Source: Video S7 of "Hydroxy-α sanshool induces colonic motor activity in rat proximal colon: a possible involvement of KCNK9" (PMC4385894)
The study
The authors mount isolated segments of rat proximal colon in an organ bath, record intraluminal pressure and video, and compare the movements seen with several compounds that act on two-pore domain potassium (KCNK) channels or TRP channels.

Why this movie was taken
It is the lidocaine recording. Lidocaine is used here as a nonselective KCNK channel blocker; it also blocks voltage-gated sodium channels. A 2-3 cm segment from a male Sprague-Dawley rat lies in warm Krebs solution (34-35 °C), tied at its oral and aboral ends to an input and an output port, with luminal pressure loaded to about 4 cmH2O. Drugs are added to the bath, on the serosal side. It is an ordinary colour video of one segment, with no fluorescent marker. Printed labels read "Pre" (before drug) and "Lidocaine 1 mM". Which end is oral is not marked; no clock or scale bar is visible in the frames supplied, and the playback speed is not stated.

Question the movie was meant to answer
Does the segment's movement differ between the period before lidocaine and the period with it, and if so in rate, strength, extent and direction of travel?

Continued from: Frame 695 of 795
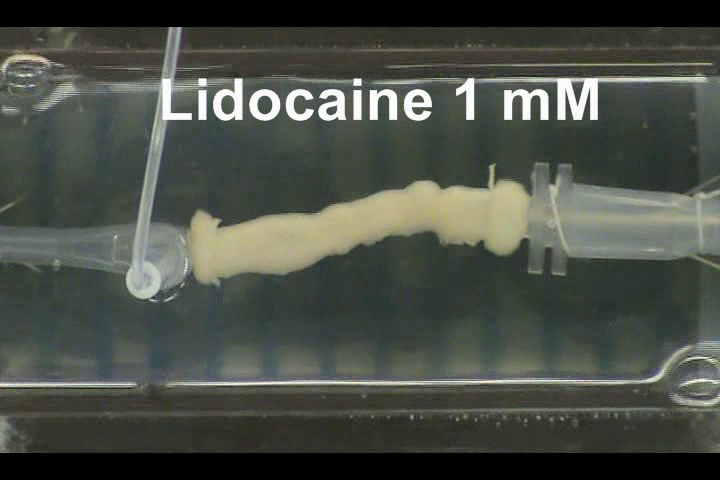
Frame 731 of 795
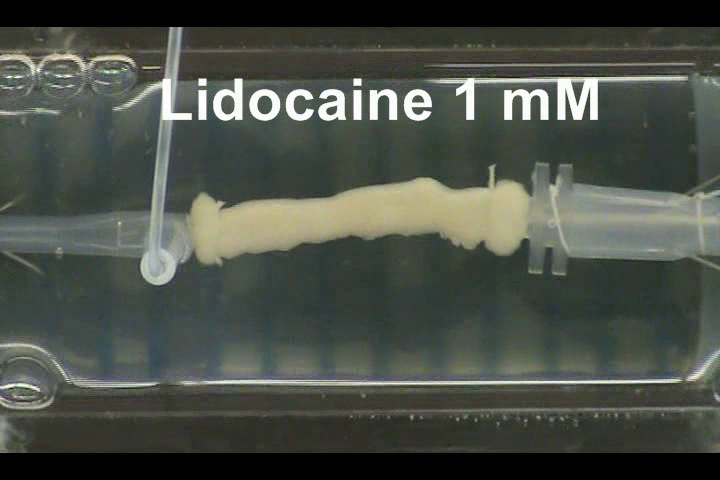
The circular muscle of the starting half completes about one more small contraction cycle and starts on the next, still without building a broad wave. The neck at about two-fifths fades, shallow scallops cross the starting half, and a similar step-like neck stands there again about 24 frames later. It then smooths again.

The far half keeps its own slower beat of about 28 frames: the knob about three-quarters along blends into a broad swelling, re-emerges, then blends again. Because the two halves differ in period, their ripples now meet in changing phase and the swelling's direction near mid-segment is harder to read than before, though on balance it still runs back toward the starting tie. By the end the starting half is slightly narrower and the middle slightly fuller, which either fluid displacement or the next far-half swelling could produce. Tone persists, with no herringbone returning.

The starting end swings in step with the far-half beat more closely than with the necks, so uneven contraction near the far end probably bends the tube, although bending could in turn exaggerate the width changes there. Pacemaker-driven muscle remains likeliest.

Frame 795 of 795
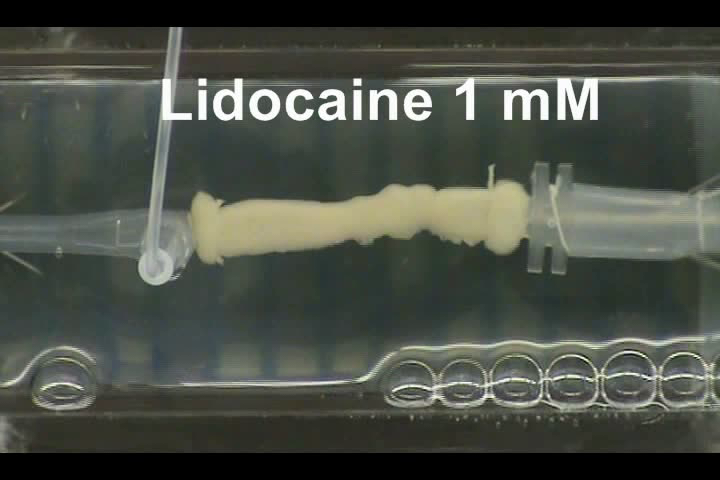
The drugged colon ends the recording still making small contractions, with no return of the broad predrug wave. Twice the wall near the starting tie rounds out behind a neck about two-fifths along, then narrows and smooths as the far half swells. In the last frame the narrowing lies near mid-segment, with a scalloped swelling ahead and slightly fuller wall behind. The starting half's necks still move toward the far tie; the far half's direction is mixed here and cannot be assigned. The two clear necks are about 32 frames apart, so the beat varies around its recent 25 or so.

Compared with before lidocaine, the slow broad wave is missing and only fast ripples remain, on a tube about a fifth narrower. These ripples existed before drug at about 40-frame spacing; they have become faster, and in the far half they came to run the opposite way for long stretches. Pacemaker-driven muscle, freed from neural inhibition and unable to recruit neural coordination, explains this best. KCNK block may add excitability, but video cannot separate it from sodium channel block, and one predrug wave without washout is a thin baseline.

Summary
The rat colon segment generates its own movement. Its pacemaker cells and electrically coupled muscle can produce rhythmic contractions, and its myenteric neurons normally coordinate them. Before drug it shows two rhythms. One broad circular contraction starts beside the tie near the upright tube, reaches mid-segment by frame 101 and travels on as a ring, while the muscle behind relaxes and refills (201). Small ripples about 40 frames apart ride on it in the same direction.

By frame 217, before the pipette appears, the starting end is already tightening again. The lidocaine label appears by 229. The next contraction is extensive, and between about 255 and 300 the whole tube becomes opaque and about a fifth narrower on average. From 335 only repeated rings and ripples follow. They come at first about 40 frames apart and later about 25. From about frame 400 they clearly run from both ends and meet just short of mid-segment, until the far half's direction becomes mixed near the end. Pacemaker-driven muscle released from neural control probably explains this, with KCNK block perhaps adding excitability.

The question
Movement differs, but the movie answers only partly. Rate depends on the pattern. The slow broad wave came once before drug and its successor about 250 frames later; no other follows in nearly 500 frames. The fast ripples quicken from about 40 frames before and just after drug to about 25 in the starting half and 28 in the far half by 550-700, assuming constant playback. Strength: rings at 340-480 are as narrow as the predrug ring or slightly narrower and deeper than predrug ripples, then shrink; excursion from the distended width is smaller, and force was not visible. Extent falls from a wave crossing most of the segment to rings that stop near mid-segment. Direction stays toward the far tie in the starting half but reverses in the far half for most of 400-700; neither can be called oral or aboral. Loss of long contractions with surviving shorter rhythmic activity matches lidocaine in whole rat colon (PMC3618275). With one predrug wave, no vehicle control and no washout, causation and mechanism remain open.

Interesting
First, opposed ripple trains meet just short of mid-segment (about 400-660), in steady phase while both beat near 27 frames (480-600), then drifting as the halves differ. This could mean two pacing regions uncoupled from a descending neural program. I am fairly confident of the reversal, less of its cause, because sway keeps time with the far half and can distort it; ripples in untreated rat colon can also run either way. Use a fixed mount, electrode arrays or calcium imaging, and compare tetrodotoxin and nitric oxide synthase block.

Second, the tube stays narrow after about frame 300, although bulges near the starting tie still fill almost to predrug width around 400-445. This could be tone or lost volume. It need not be lidocaine: in the paper's AITC recording the segment became narrow and opaque before drug. Pair diameter maps with pressure and volume and time-matched controls.

Third, broad waves disappear, but in the paper's untreated control recording three of six contractions stopped about a third along. Short extent alone is therefore weak evidence; the long absence of any full wave is stronger. Longer baselines, vehicle addition and washout would test it.

